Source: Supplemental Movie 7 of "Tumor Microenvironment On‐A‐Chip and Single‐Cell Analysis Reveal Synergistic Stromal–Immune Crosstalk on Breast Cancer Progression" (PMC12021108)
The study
The authors culture human triple-negative breast cancer cells (Sum159) in a collagen/Matrigel tumour region of a microfluidic chip. The adjoining collagen I stroma region holds patient-derived cancer-associated fibroblasts (CAFs), THP-1-derived macrophages, both, or neither. They compare cell behaviour across these conditions.

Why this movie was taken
It is part of the single-cell migration analysis, here following CAFs in the triculture (Sum159, CAFs and macrophages together, no drug). Sum159 cells express mCherry (red); CAFs and macrophages are unlabelled and seen in transmitted light. Single panel, 10x objective. Numbered coloured dots (1 blue, 2 green, 3 red) and lines are manual tracking overlays, not fluorescence. Recording began after about 48 h of co-culture; stated as one frame every 45 min for 16 h, although 25 frames at that interval would span about 18 h. No clock is printed. Scale bar 50 µm.

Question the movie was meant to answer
How do CAFs move through the 3D stroma when cancer cells and macrophages are both present, in speed, direction and distance?

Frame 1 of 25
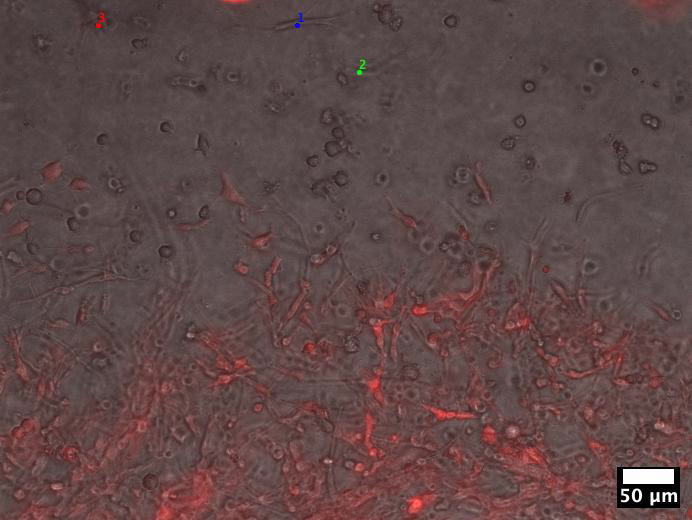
This chip models the border of a triple-negative breast tumour. Sum159 cells, marked by mCherry, grow in collagen/Matrigel beside a collagen I stroma holding unlabelled CAFs and macrophages. In other 3D collagen systems, fibroblasts move mesenchymally: they extend long protrusions, grip fibres through integrins, pull with actomyosin and open space with matrix proteases. Cancer cells and macrophages can tune this with secreted factors such as TGF-β and PDGF, while CAF traction and matrix remodelling can in turn open routes for invasion. Tracking asks how fast, how far and in what direction CAFs travel when both partners are present.

After about 48 h together, the border is already mixed. Sum159 cells crowd the tumour side, and spindle-shaped mCherry-positive cells lie singly ahead of the mass, consistent with mesenchymal invasion before filming began. Long, thin unlabelled cells among and ahead of them are probably CAFs, while the small rounded unlabelled cells in the stroma are probably macrophages, though shape alone cannot exclude rounded or dying cells of another type. The three tracked CAFs sit deep in the stroma, roughly 200 µm or more from the dense tumour. Cell 1 is clearly stretched into a bipolar spindle, suggesting adhesion and tension along one axis, but a single frame cannot show which way it will move.

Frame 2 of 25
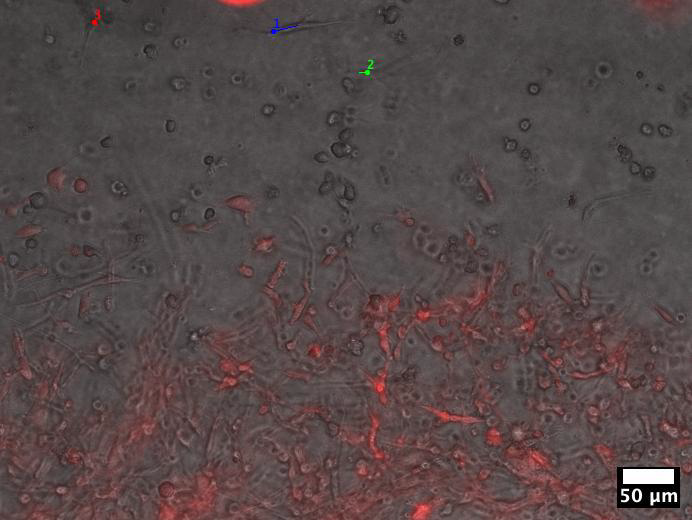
CAF 1 stays anchored even though its tracked point moves. The point shifts about 25 µm along the spindle in one interval, parallel to the tumour edge, but the spindle and its two long processes only share the roughly 5 µm shift that the whole gel shows. The step therefore mostly reflects which part of a cell about 120 µm long was marked, not travel. A thin bipolar body stretched between two processes fits a mesenchymal cell gripping collagen at both ends and holding tension along one axis.

CAFs 2 and 3 do not clearly move either. CAF 2's point shifts about 8 µm, mostly with the gel. CAF 3's point goes about 6 µm against it, with no matching displacement of the cell. CAF 3 does send a thin process some 35 µm toward the tumour, probably probing the matrix.

Nearer the tumour, some mCherry-positive Sum159 cells reshape without much travel: one tapered cell ahead of the mass becomes shorter and broader, probably by retracting a protrusion. One interval cannot establish persistence or any effect of the macrophages.

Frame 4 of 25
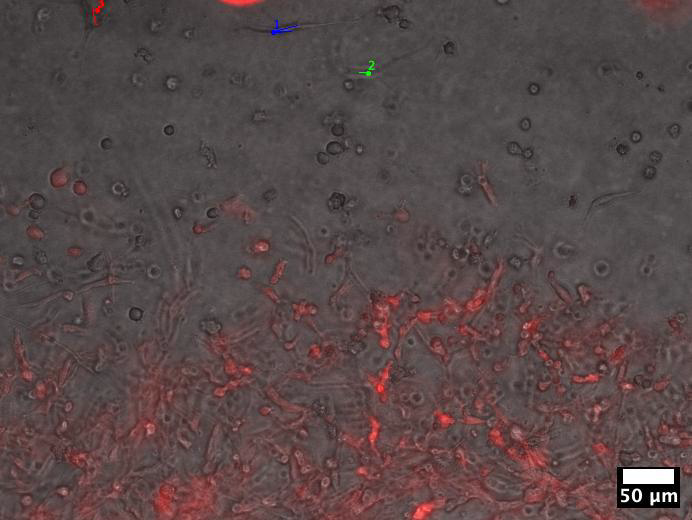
CAF 1 holds its ground as a taut spindle. Its tracked point slips about 18 µm one way and then returns, while the body and both processes stay in the same stretch of stroma, so the point wanders over a stationary cell. Adhesions at both ends probably balance each other, keeping the cell stretched but not moving.

CAF 2 also stays put, its curved body carrying a long, thin process that slants away from the tumour. CAF 3's point moves about 12 µm away from the tumour and then 4 µm, but its branched body does not follow. Its thin tumourward process persists, so it keeps an attachment or a probe on that side.

Small rounded stromal cells, probably macrophages, rearrange more freely, and some gather into a tight clump. At the tumour side, a bright Sum159 spindle shortens into a compact body, and several singly lying Sum159 cells round up, presumably by retracting protrusions. Rounding before division is possible, but no division is visible.

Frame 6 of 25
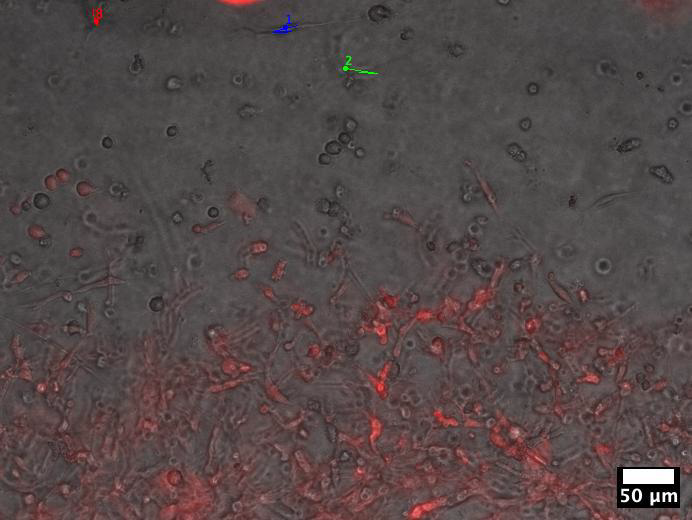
CAFs remodel their processes without moving their bodies. CAF 3 shows this best: its tumourward process, about 35 to 40 µm long before, is now a stub of about 10 µm, probably because its tip adhesion let go and contraction pulled it in, although a focus change could hide a thin tip. CAF 2's tracked point jumps about 31 µm, but it moves from one part of a curved cell to another; the body keeps its place and the long process is still there, its far end fainter or withdrawn by perhaps 20 µm. CAF 1 remains a stationary spindle.

Sum159 cells are plastic rather than simply rounding up. One large rounded cell ahead of the mass is replaced by two smaller, touching mCherry-positive cells, strongly suggesting division about 3.75 h into the recording. Elsewhere one compact cell spreads into a spindle and another spindle lengthens, presumably through renewed protrusion and adhesion. The probable macrophage clump has loosened, suggesting its contacts were transient.

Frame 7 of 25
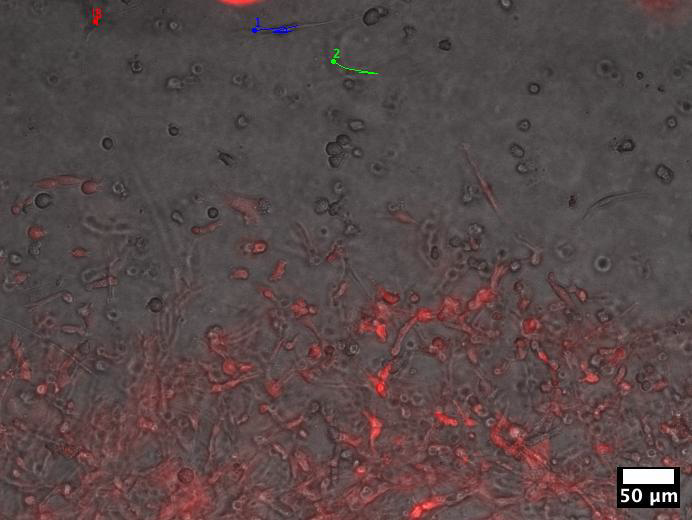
CAFs remain in place while Sum159 cells divide and extend beside them. CAF 1's tracked point lands about 31 µm along its spindle, near one end, but the spindle itself does not slide, so this is no breakout. CAF 2's point steps about 14 µm along the curve of its own body, which also holds still. CAF 3 keeps only a short stub on its tumour side. Stable bodies with changing processes suggest that adhesion on several sides is strong enough to stop one side from pulling the cell along.

Among Sum159 cells, the touching pair of probable daughters respreads: two elongated mCherry-positive cells now lie end to end, together about 50 µm long, as expected when daughters regain adhesion after division. Another Sum159 spindle extends its tip roughly 15 µm into the stroma without moving its rear: protrusion ahead of translocation. The bright cells in the dense tumour largely keep their places.

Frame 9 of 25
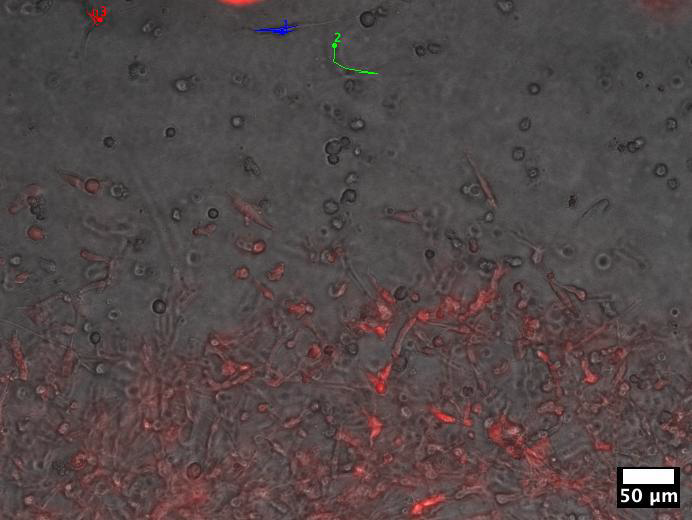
CAF 3 rebuilds its tumourward process, which grows from a stub of about 10 µm to roughly 30 µm while the body stays put. This looks like renewed protrusion and regripping on a side it had just released. Its tracked point swings about 17 µm out and back without moving the cell. CAF 1's point returns in steps of about 20 and 7 µm along a stationary spindle, and CAF 2's point climbs 5 and then 10 µm along the edge of its curved body. None of the three CAFs translocates.

An untracked slender cell ahead of the tumour, probably a CAF, holds its long arc and then folds its stroma-side end back into a hook, cutting its end-to-end span from about 75 to 35 µm, as if that end had detached and contractile tension pulled it in.

The two probable Sum159 daughters move apart. A broad Sum159 cell at the front narrows into a spindle about 55 µm long, probably repolarising, while the bright chain of Sum159 cells behind it largely stays put.

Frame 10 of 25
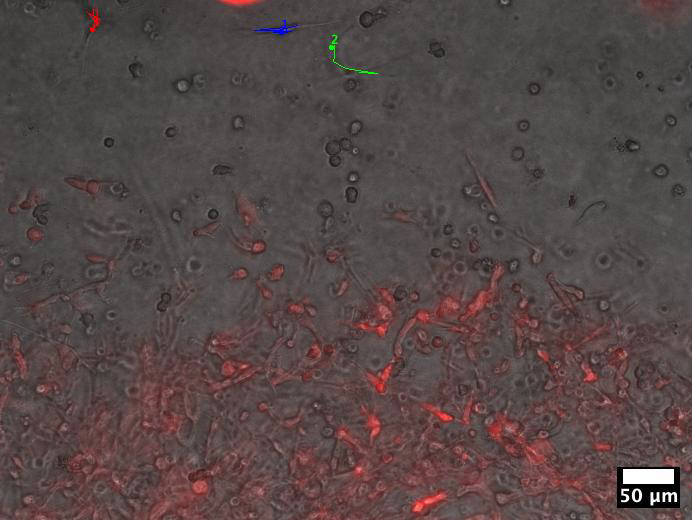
CAF 3 keeps extending its tumourward process, now roughly 40 µm long with a thicker base, so the earlier retraction was one half of a protrusion cycle. Its tracked point moves about 12 µm toward that base, but the body stays where it was. CAF 1 remains a taut spindle and CAF 2 a stationary curved cell with its process still extended; their points barely shift.

The slender cell near the tumour stays folded as a hook about 35 µm across, so it has neither collapsed further nor recovered its length. This suggests the remaining adhesions hold it while the released end has not yet regripped.

The front Sum159 spindle shortens and broadens again, so its apparent repolarisation was brief. The bright Sum159 chain holds its layout. By contrast, small unlabelled cells, probably macrophages, rearrange around it and in the stroma, where a neighbouring pair draws into one compact clump.

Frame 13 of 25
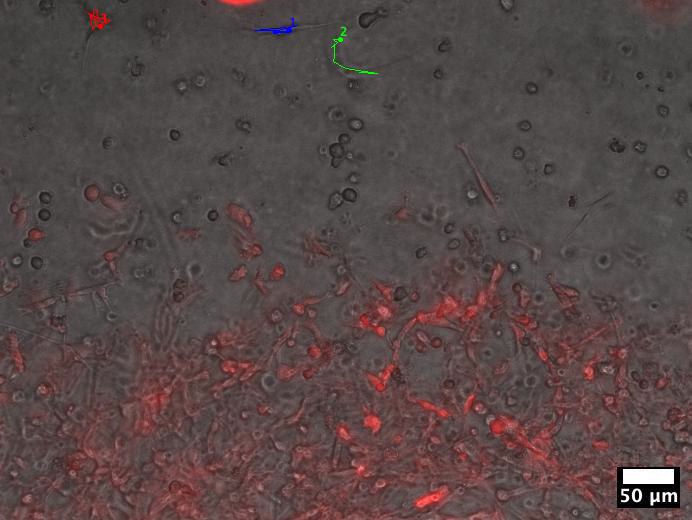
CAF 3 now grips in at least two directions: a long process points tumourward and a side arm extends parallel to the tumour edge. Its tracked point goes about 13 µm away from the tumour, then 20 µm out along that side arm, then partly back, while the body stays still. CAF 1's point moves within a stationary spindle, and CAF 2's steps of 4 to 8 µm follow the edge of an unmoving curved body. With pull spread over several processes, no single side is winning.

The slender cell, still hooked at first, opens and straightens into a line about 60 µm long. This extension favours renewed protrusion and regripping over simple elastic relaxation.

A long Sum159 spindle extends its stromal tip about 10 µm with its rear nearly fixed. Another tapered Sum159 cell shortens, then rounds up, through adhesion loss or possibly before mitosis. The bright chain keeps its arch, but one broad segment resolves into compact bodies, perhaps by division or cells separating. Probable macrophages keep reshuffling contacts.

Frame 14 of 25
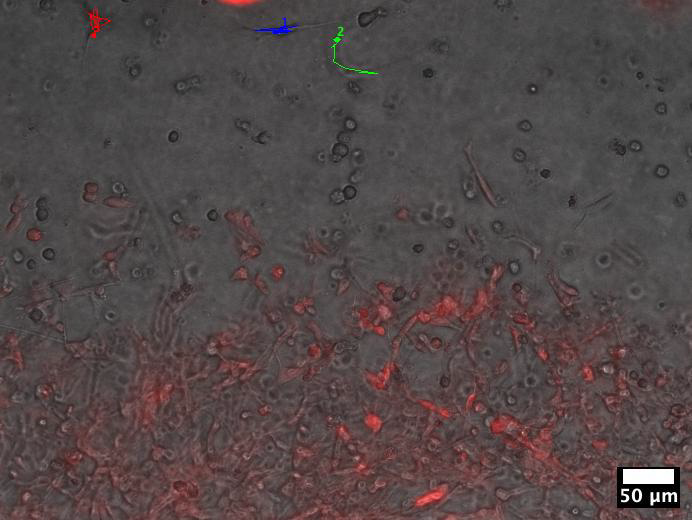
A Sum159 cell at the invasive edge has almost certainly divided. The large rounded mCherry-positive cell of the last frame is replaced, in the same spot, by two smaller round cells pressed together. This supports the mitotic explanation for rounding here, although another Sum159 cell ahead of the mass also loses its points and compacts without dividing. Proliferation and invasive shape change thus go on side by side.

The CAFs remain anchored. CAF 3's tracked point moves about 12 µm to the base of its tumourward process, but its body, side arm and process keep their places. CAF 1's point shifts about 10 µm along a stationary spindle and CAF 2's only 3 µm or so, so none has begun a run.

The large Sum159 spindle and the bright chain hold their places. Faint rounded bodies appear beside the chain, possibly cells coming into focus or a blebbing cell.

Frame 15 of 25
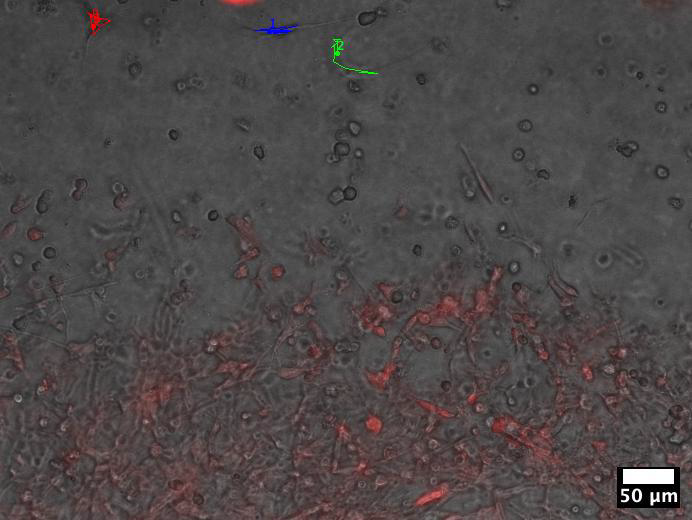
CAF 2 lengthens its long process without moving its body: the process now reaches about 15 µm further, toward a round stromal cell, probably a macrophage. Its tracked point drops about 14 µm toward the tumour, but only along the edge of the same curved body, so no retreat has occurred. CAF 1's and CAF 3's points shift about 10 µm over stationary cells. Extending a process from a fixed body lets a CAF probe and load new collagen before any commitment to move.

At the invasive edge, the probable Sum159 daughters are no longer two separate rounds. A two-lobed body lies about 11 µm away, perhaps the same pair shifting while still in contact; mCherry is dimmer across this whole frame, so its faintness does not count against it. The neighbouring Sum159 spindle compacts, showing again how readily these cells lose their elongated shape.

Probable macrophages keep changing partners: one pair draws into a clump while another separates. The bright Sum159 chain keeps its arch, although its lower limb thins where it joins.

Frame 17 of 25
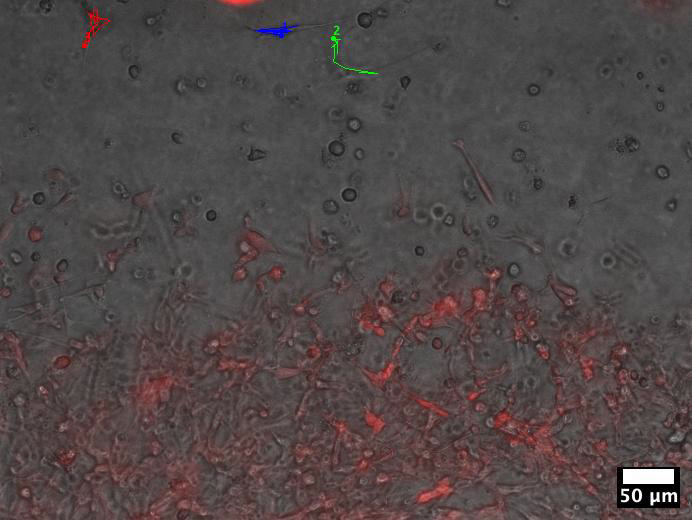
CAF 3 changes its set of anchors rather than leaving. Its side arm, present since the early frames, withdraws by about 10 µm, so the cell narrows to a bent body with the tumourward process still extended. Its tracked point moves about 13 and then 9 µm out along that process, but the body does not follow, so this is neither departure nor chemotaxis toward the cancer cells.

CAF 2's process, now about 65 µm long, reaches a round stromal cell, probably a macrophage. Contact could allow adhesion or signalling, but a chance crossing in projection is possible. Its point moves 10 and then 6 µm away from the tumour over an unmoving body; CAF 1's shifts 11 µm one way and 23 µm back along a stationary spindle.

Deep in the tumour, a bright round Sum159 cell becomes two touching lobes, then a compact angular body. Division followed by respreading is plausible, but separate daughters are not resolved. A Sum159 cell at the front broadens, probably through renewed adhesion. In the stroma, a touching pair of probable macrophages separates.

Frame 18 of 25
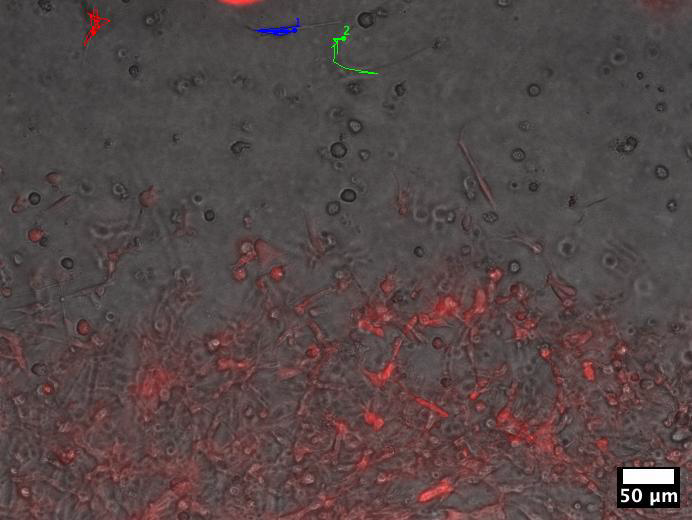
The CAFs stay tethered. CAF 3's tracked point swings about 16 µm back from its process onto the body, which has not moved, and the tumourward process is still out. CAF 2's process keeps its contact with the round stromal cell, so the apparent meeting lasts more than one interval; its point shifts about 10 µm over a stationary body. CAF 1's point moves about 13 µm along its spindle.

At the invasive front, the large Sum159 spindle pushes a fine tip some 10 to 15 µm further into the stroma while its rear stays put. Another Sum159 cell loses its points and compacts, and in a small front cluster a broad, fan-shaped cell parts from its rounded neighbour. The bright chain loosens: its lower limb has pulled away from the arch, leaving a gap, probably through loss of cell-cell contact.

In the stroma, an irregular unlabelled cell moves about 20 µm. The authors track this cell as a macrophage in another movie of the same field.

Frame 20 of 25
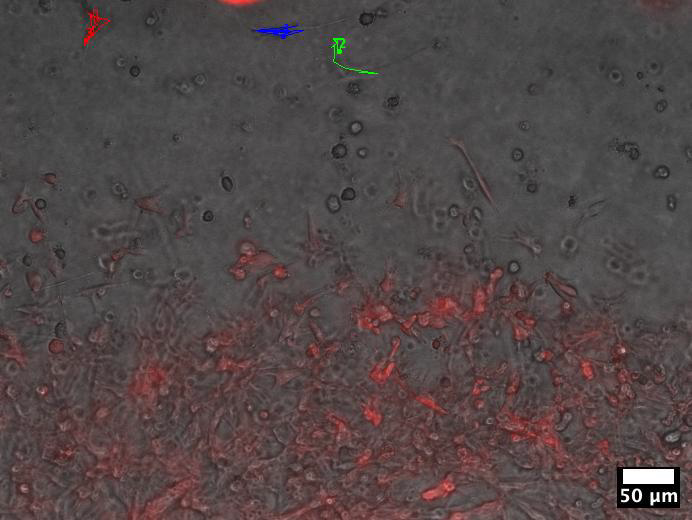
CAF 3's tumourward process, long since mid-recording, begins to shorten, while its body holds its ground. Its tracked point returns about 14 µm to the process and stays there, so nothing swings back. CAF 1's point moves 9 µm out along its spindle and about 20 µm back; the spindle's body stays, while one of its processes is gradually being drawn in. CAF 2's point drops about 11 µm over a stationary body whose long process still reaches the round stromal cell.

By contrast, the probable macrophage moves about 27 µm tumourward, then 13 µm more, and becomes a smooth oval. That persistence fits fast amoeboid movement, though chemotaxis is unproven. A second round cell creeps about 13 µm tumourward past CAF 2.

The large Sum159 spindle's fine tip retracts and its front bends sideways, so that extension did not lead to advance. A compacted Sum159 cell respreads into a pointed triangle. The bright chain's lower limb remains detached from the arch and looks like separate bodies, probably as cells loosen contact.

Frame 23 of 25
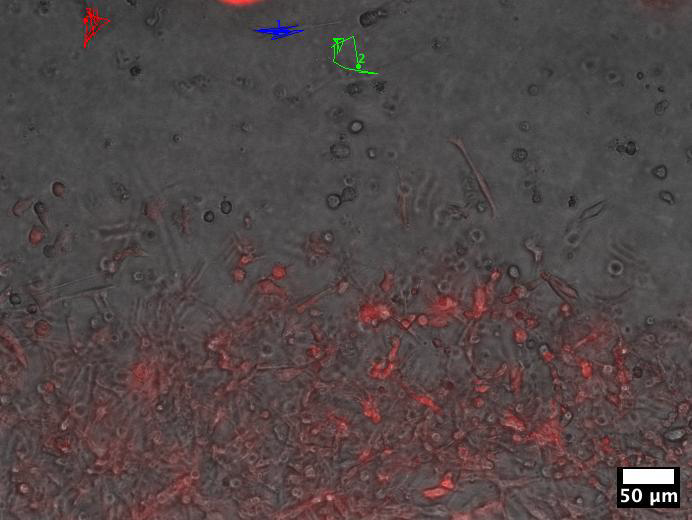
A Sum159 cell at the tumour edge almost certainly divides. A round mCherry-positive cell about 16 µm across is replaced, in the same spot, by two smaller cells pressed together, which have parted by the last frame, so proliferation continues late in the recording.

CAFs still reach out without travelling. CAF 2's tracked point steps 17 µm and then about 30 µm, but its body and its long process hold still. It now also carries a second thin process, some 35 to 40 µm long, slanting tumourward from the opposite end. CAF 3's tumourward process has shortened to about 10 to 15 µm, and its point moves back onto the body. CAF 1's spindle stays put.

The probable macrophage stretches, advances about 25 µm tumourward, then stops and rounds beside another round cell, still consistent with amoeboid movement.

Sum159 cells do not all invade forward. A broad cell leaves a small front cluster, bends into a crescent, then respreads about 30 µm back toward the tumour. The earlier pointed triangle compacts, whereas another front cell lengthens into a spindle.

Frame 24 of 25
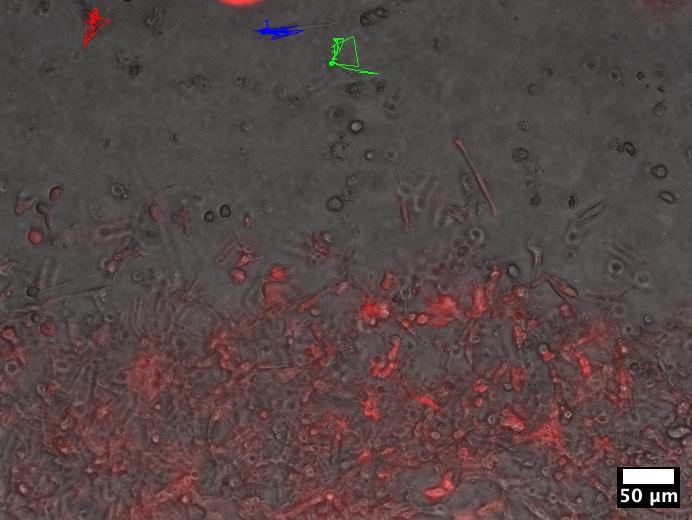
CAF 2 stays where it has been throughout, held between its long process toward the round stromal cell and a second, thinner one slanting tumourward. Its tracked point moves about 26 µm parallel to the tumour edge, closing a loop over the cell's own curved outline, so no ground is gained or lost. Opposing processes of this kind probably put collagen under tension from a fixed base. CAF 1's point shifts about 13 µm along its spindle and CAF 3's about 8 µm, with no new excursion.

Sum159 cells again change shape more than they travel. Near the edge, a compact round cell becomes a narrow, irregular body about 20 µm long, and a short one nearby lengthens to about 30 µm, probably by respreading. The large front spindle and the bright chain's remaining pieces hold their places. The macrophage that travelled tumourward now rests as a round cell beside its neighbour.

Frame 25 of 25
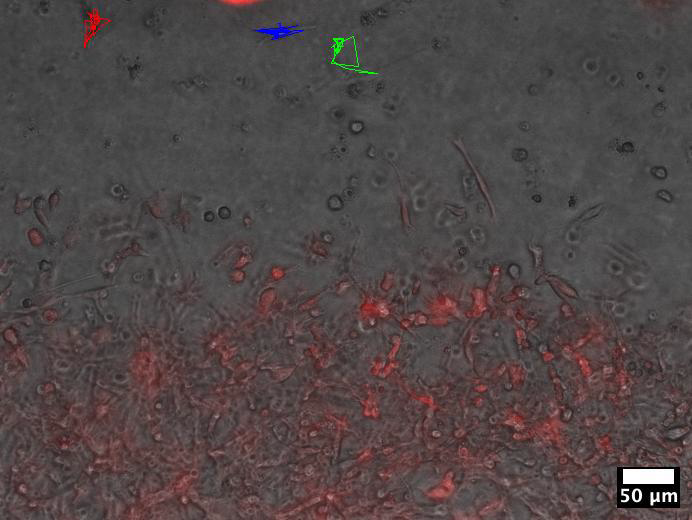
The tracked CAFs end the recording where they began. CAF 2's tracked point moves about 14 µm, finishing roughly 35 µm from its first mark, and CAFs 1 and 3 add no new ground. Over 18 h the points wander across patches about 40 to 50 µm wide, but the visible cell bodies stay within a few micrometres of their places, with no bias toward or away from the cancer cells. What changes is the processes, which retract, regrow and reach out. In other collagen gels, fibroblasts likewise extend and retract processes on the spot, displacing matrix without migrating (PMC2764386). Without the other cultures, the macrophages' influence cannot be judged.

At the front, one mCherry-positive Sum159 cell lengthens from about 20 to 30 µm, probably by respreading, and a tapered neighbour broadens. Elsewhere at the tumour edge, a joined Sum159 mass resolves into a round cell and a separate oval one, probably by loosening contact. The large spindle holds its place, while the bright chain has broken into separate pieces since the early frames.

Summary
CAFs, macrophages and Sum159 cells share one collagen border but behave differently. Times assume 45 min per frame (18 h in all). The three tracked CAFs stay anchored: their bodies hold their places while their processes change. CAF 1 is a taut spindle throughout. CAF 2, a curved cell, extends a long process that reaches a round stromal cell, probably a macrophage, by about 12 h and later grows a second, tumourward process. CAF 3 retracts its tumourward process by about 3 h, rebuilds it to roughly 40 µm by 6.75 h, withdraws a side arm at about 12 h and shortens the process again late.

mCherry-positive Sum159 cells round, respread and lengthen at the invasive front. At least three probably divide, with paired daughters first seen at about 3.75, 9.75 and 15.75 h. The bright Sum159 chain keeps its arch at first, then its lower limb separates by about 12.75 h. Rounded stromal cells, probably macrophages, form and break contacts, and one travels tumourward between about 12 and 15.75 h.

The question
The tracks suggest irregular motion: median steps of about 9 to 13 µm, at most about 31 µm per interval, and path lengths of 250 to 330 µm (14 to 18 µm/h). After allowing for the early gel shift, net displacement is only about 10 to 35 µm, with no sustained bias toward the tumour. Most of this motion is not travel. After the shared shift between frames 1 and 2, the visible bodies stay within a few micrometres, while the points move along the spindle (CAF 1), around the curved outline (CAF 2) or onto processes (CAF 3). Track-based speeds therefore overstate migration here. The better answer is on-the-spot protrusion and retraction, as described for fibroblasts in other collagen gels (PMC2764386), which can load matrix without moving the cell.

Only three cells are followed, CAF 3 is partly outside the field, and movement out of the focal plane is not measured. In the paper's CAF-plus-Sum159 movie some CAFs visibly travel, one by nearly 90 µm, but one field per condition cannot show that macrophages hold CAFs back.

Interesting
1. CAF processes cycle while bodies stay fixed. CAF 3's process shrinks and regrows (frames 4, 6 and 10), and a slender untracked cell near the tumour, probably a CAF, folds from a 75 µm arc (frame 7) to a hook (frames 9 to 11) and straightens again (frame 13). This suggests adhesion failure and regripping. The shape changes are clear, though focus may hide thin tips; the cause is a guess. Label CAFs and paxillin, image collagen by reflectance, and inhibit ROCK.

2. A Sum159 spindle at the front lengthens from about 50 to 90 µm (frames 1, 7 and 25) while staying nearly in place. Elongation may therefore be separate from invasion, perhaps because the matrix confines the nucleus. I am fairly sure of the lengthening and unsure of the cause. Label nuclei and compare MMP inhibition with softer or more porous collagen.

3. One macrophage, a cell the authors also track as such, travels tumourward over frames 17 to 22 while the CAFs stay put; other round cells near it barely move. This may be amoeboid movement guided by tumour signals such as CSF-1, but it is one cell that had earlier wandered back and forth, so confidence is low. Label macrophages, track many, and block CSF1R.

